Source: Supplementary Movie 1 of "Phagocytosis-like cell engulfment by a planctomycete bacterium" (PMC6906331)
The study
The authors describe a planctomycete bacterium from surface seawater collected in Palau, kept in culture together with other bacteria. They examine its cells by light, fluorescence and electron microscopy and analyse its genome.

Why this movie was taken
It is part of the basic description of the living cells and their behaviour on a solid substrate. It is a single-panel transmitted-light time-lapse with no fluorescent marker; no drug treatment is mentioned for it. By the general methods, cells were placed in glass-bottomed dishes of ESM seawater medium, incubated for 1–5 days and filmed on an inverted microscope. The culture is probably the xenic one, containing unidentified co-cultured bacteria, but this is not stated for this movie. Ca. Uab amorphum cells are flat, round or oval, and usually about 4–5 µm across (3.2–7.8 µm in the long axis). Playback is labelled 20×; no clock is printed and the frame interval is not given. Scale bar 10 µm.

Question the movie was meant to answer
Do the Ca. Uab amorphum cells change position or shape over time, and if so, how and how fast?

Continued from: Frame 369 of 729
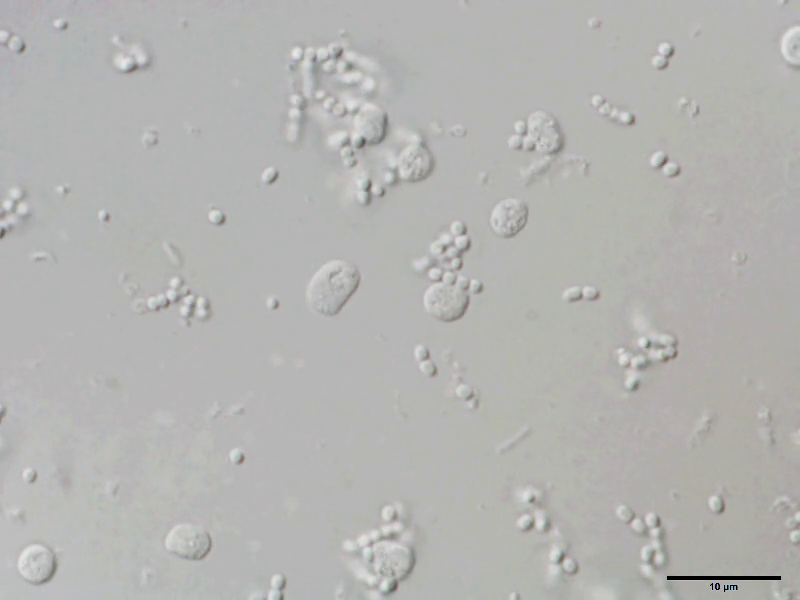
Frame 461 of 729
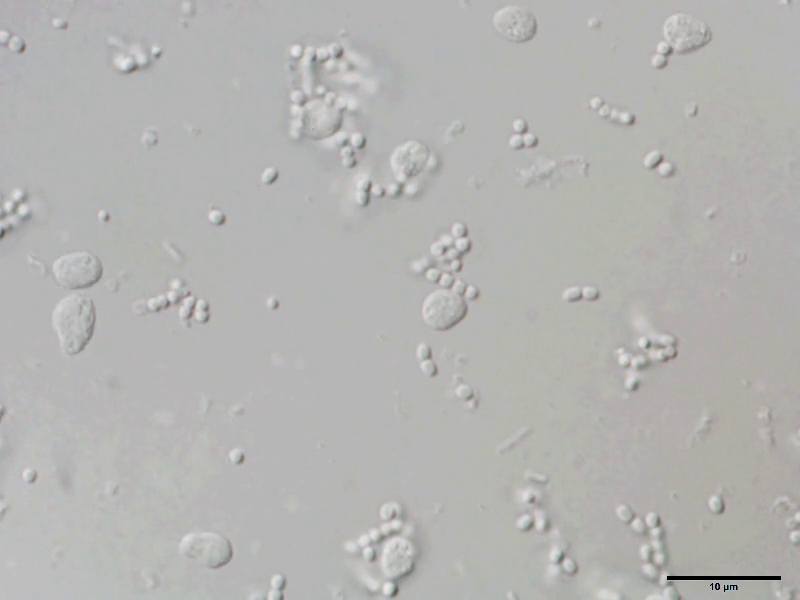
The two bodies left by the split are probably both viable daughter cells, because each stays compact and granular and one becomes fully motile. The freed product creeps less than about 0.1 µm per frame until 400, then speeds up to roughly 0.3 µm per frame by 430–446, covering about 19 µm in all. Its sibling stays with the cocci, bending and rounding. This favours division over tearing of a damaged cell, though parting of two adherent cells would also leave two intact ones.

The right-hand cell leaves its coccus trio by 400 with all three cocci still on the glass, so prolonged moulding again ended without uptake. The left-central cell's pit is gone by 400 with no sign of prey, supporting a transient fold. That cell travels about 23 µm and draws out a blunt tip near a newcomer from beyond the field; they remain separate.

The far lower-left newcomer, which had lost its round body from view as it halted, shifts less than about 1.5 µm until 415, then crawls away at roughly 0.2 µm per frame. No body is left on the glass; if it had been underneath, it went with the cell, but it may have washed away earlier. The halt was a pause, not loss of motility.

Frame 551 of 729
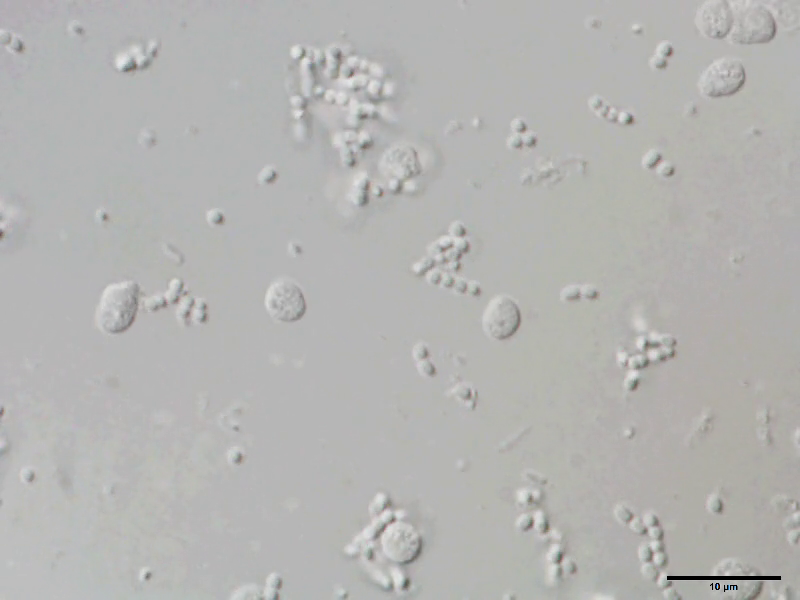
The *Uab* cells go on testing neighbours and letting go, with one possible uptake to follow. The left-central pair parts, and one cell crawls along the coccus chain, becomes angular against it by frame 506, then rounds up and leaves the chain essentially intact. It continues at about 0.2 µm per frame to a lone coccus, the same one an earlier cell overran and released, touches it at 536 and covers its position by 551. The coccus could be engulfed or underneath, since a loose particle nearby is a separate arrival; only the cell's departure can decide.

The central cell stays against its cocci until about 521, then moves roughly 4 µm in the last 15 frames. The long-stationary lower-left cell creeps off as a teardrop, its thread running back to where it gathered up a strand earlier. Between 527 and 531 it pulls free and rounds up, so that strand may have tethered it.

In the upper cluster, the wedged cell blurs with its cocci after 506 while adjacent cells stay sharp, so it probably lifted off the glass. The cocci are sharp again at 551 only because the microscope was refocused; the cell is gone.

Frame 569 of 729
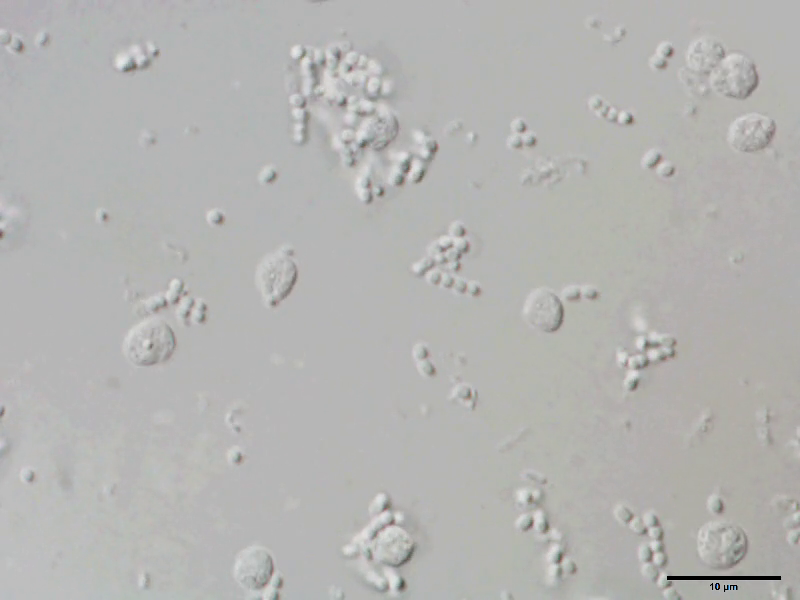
The *Uab* cell that covered the lone coccus has probably not swallowed it. As the cell creeps about 2 µm onward, its rear narrows from frame 560 to a teardrop with a small dark knob at the tip, close to where the coccus lay. The coccus was more likely underneath and stuck to the envelope, which weakens uptake; if the knob is only a drawn-out tip, engulfment stays open. Its leading margin meanwhile meets the loose particle, which remains outside.

The angular cell at the left-hand chain rounds up by 557 and slides beneath it, covering about 4 µm. A round pit with a bright centre appears in it by 566–569; an earlier pit vanished, so a fold or vacuole is as likely as prey.

In the upper cluster, the granular cell squeezes about 3 µm deeper into the mat, and the cocci it leaves rearrange abruptly at 554–557, as if released. At upper right, two cells travel together in contact, while a third covers 5–6 µm, briefly pointed, then rounds up.

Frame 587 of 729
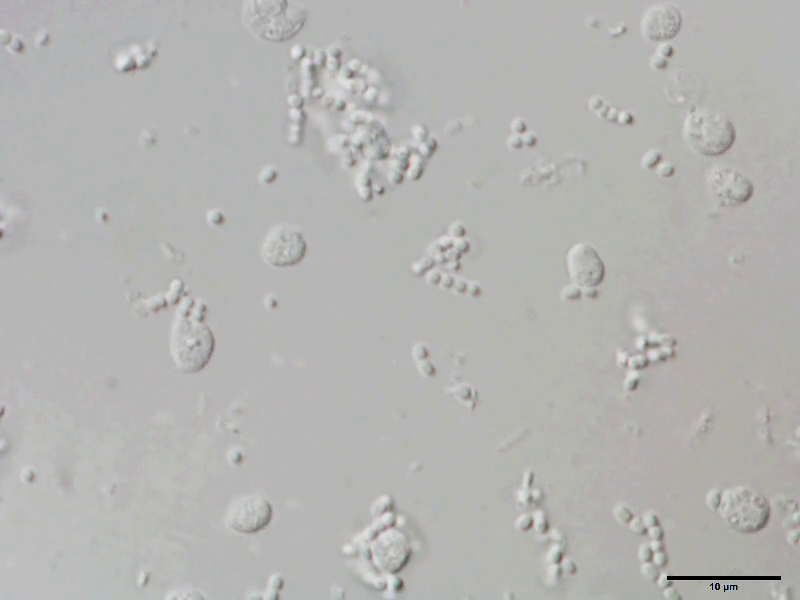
The left-central *Uab* cell did not swallow its coccus. Between frames 569 and 572 its teardrop tip lets go, the cell rounds up, and a coccus remains on the glass where the knob was. My suggestion of engulfment was therefore wrong; the envelope probably stuck to the coccus and stretched before recoiling.

The right-central cell shows how crawling can mimic uptake. It crowds over one end of a coccus pair at 575–581, partly hiding it, then pivots to the far side by 584. It covers about 5 µm in all, and both cocci stay in place outside it.

At upper right, the travelling pair separates, so their adhesion is also reversible. The larger cell crawls away with a strand from loose material trailing behind, while the third briefly folds into two lobes near 581 and becomes compact again, with no coccus pressing on it.

In the left-hand cell, the pit flattens to a slit by 578 and then fades as the cell lengthens against cocci, favouring an envelope fold over prey.

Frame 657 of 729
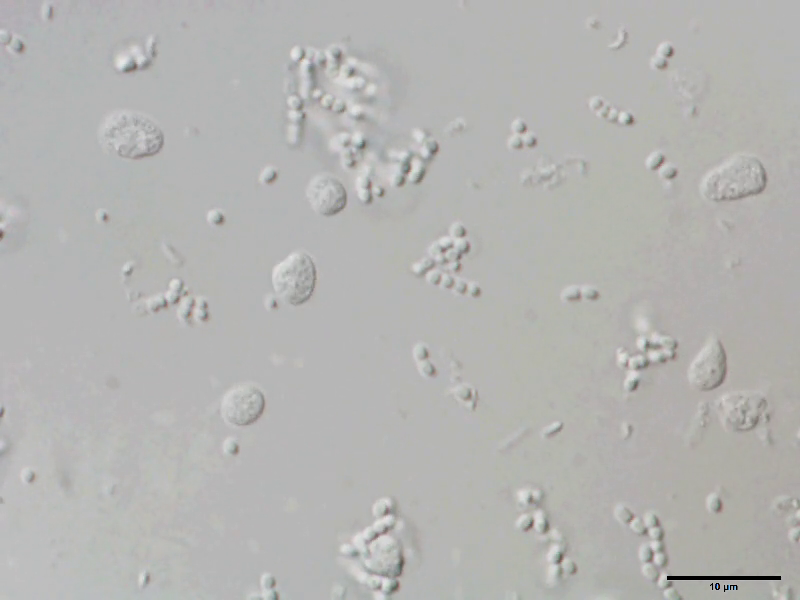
The *Uab* crawlers can turn back as well as pause, so their motors or grip can probably be redirected around the cell. The left-central cell inches toward the upper cluster, backtracks almost 3 µm between frames 622 and 634 with nothing visibly touching it, then advances again. The larger upper-right cell also turns back, while the third upper-right cell, the one that had folded, covers about 20 µm at nearly 0.3 µm per frame.

That third cell meets the right-central cell around 629. They press together, then part, leaving the right-central cell a teardrop, probably still stretched by an adhesion.

The left-hand cell bends around its cocci until 634, then leaves and covers about 7 µm by 657. It presses over the edge of the lone coccus at 643–647, is drawn to a point there at 649, then frees itself with the coccus still in place. The lower-left cell shifts its coccus about 1.2 µm, releases it and nearly stops; the coccus springs part of the way back, as if loosely tethered to the glass.

The granular cell in the upper cluster vanishes between 610 and 622 while its cocci rearrange; defocus, detachment or lysis could explain this.

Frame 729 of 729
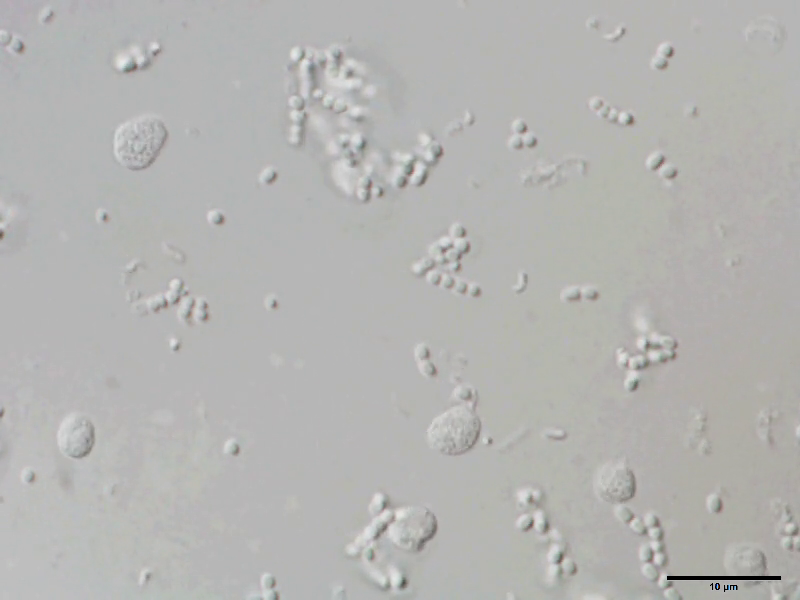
Travelling *Uab* cells keep deforming around obstacles and leaving them outside. The left-hand cell crawls about 19 µm (about 0.27 µm per frame) and by frame 705 overlaps and indents around a coccus pair, but by 729 both cocci are back in view where they were. Once more overlap resembles uptake without proving it. A knob of loose material now touches its margin.

The right-central teardrop rounds up by 669, supporting stretched-adhesion recoil, and then travels about 13 µm overall. Its former partner leaves the field, and strands that lay beside it remain on the glass. The left-central cell reaches the upper cluster by 661–667, squeezes against its cocci and blurs from about 697, so it probably climbs off the glass among them. The cell enclosed by bottom cocci shifts about 3 µm outward after 693, and its cocci rearrange as if it had propped them apart.

The upper-left cell develops a shallow waist around 693, then rounds, barely travelling and touching no coccus. Internal force or changing grip could do this; it is not division.

The movie ends with independent crawling and reversible reshaping well supported, but engulfment unproven and the motor unidentified. Without a frame interval, absolute speed stays unknown.

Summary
Ca. Uab amorphum cells crawl over glass with an envelope soft enough to bend, stretch and recover. From the first frames they travel in different directions while most cocci stay put, so each cell probably generates its own traction. Steady crawlers cover roughly 0.2–0.3 µm per frame. Some pause, then restart abruptly (171–177; about 415) or backtrack (622–634).

Cells mould around cocci and neighbours. Many draw out a point, then round up within a few frames (115–119, 151–155, 527–531, 569–572), as if a sticky attachment stretched an elastic envelope and let go. Isolated cells also notch or fold (about 73, 581, 693), so internal force or uneven grip probably contributes.

A ragged central cell narrowed to a thread, which failed at 361–365, and parted into two compact bodies; one crawled away by 430–446. This is probably division. The initial dumbbell probably did not divide: its outer lobe blurred and vanished at 179–191, and one large cell later left the cluster (265–291). Apparent uptake usually ended with the cocci back outside, and none was confirmed.

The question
The cells change both position and shape; the movie answers "whether" clearly and "how and how fast" only partly. Independent crawling is clear by frame 43, and crawlers passing in opposite directions at 217–227 confirm it. Reversible reshaping shows at 59–73, 139–142, 151–155 and 569–572.

The usual pace is 0.2–0.3 µm per frame, with brief steps two to three times that. If the 20× movie plays at 30 frames per second, which is my assumption, 0.2–0.3 µm per frame would be roughly 0.3–0.45 µm/s; without the frame rate, real speed stays unknown. The motor is also unseen: pili, moving adhesins and internal filaments all remain possible.

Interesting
1. Opposing traction may finish division. The thread between two lobes lengthened, then failed at 361–365, and both ends recoiled. Later work reports that this species divides by crawling apart on a surface until such a thread breaks, and lacks most canonical division genes (PMC11481906). The dumbbell, whose outer lobe seemed to lift off the glass, apparently fell back into one cell; perhaps division fails without grip. I am fairly confident of the division, less so of the failed one. DNA and membrane dyes, followed through whole cycles on sticky and non-sticky glass, would test this.

2. Motility appears to switch on, off and sometimes around. One far lower-left cell halted at about 365, just after a loose round body at its margin was lost from view, and crawled away after about 415; another cell reversed at 622–634. A third sat for some 300 frames where it had gathered up a strand, then dragged a thread and broke free at 527–531, so some halts may be tethering. I am confident of the pauses, unsure whether motors or adhesion change. Interference-reflection microscopy and traction measurements, with energy inhibitors, could separate these.

3. Contact with cocci rarely, if ever, led to uptake here. The same lone coccus was overrun or pressed by three cells (79–117, 541–571, 643–651) and stayed within about 0.2 µm of its place; another cell left a trio after long moulding (343–400). The cocci may be unsuitable prey, or the cells sated. Only the loose body lost at 363–365 has no known fate. I am confident of release, unsure why. Starved cells offered different labelled bacteria would test this.

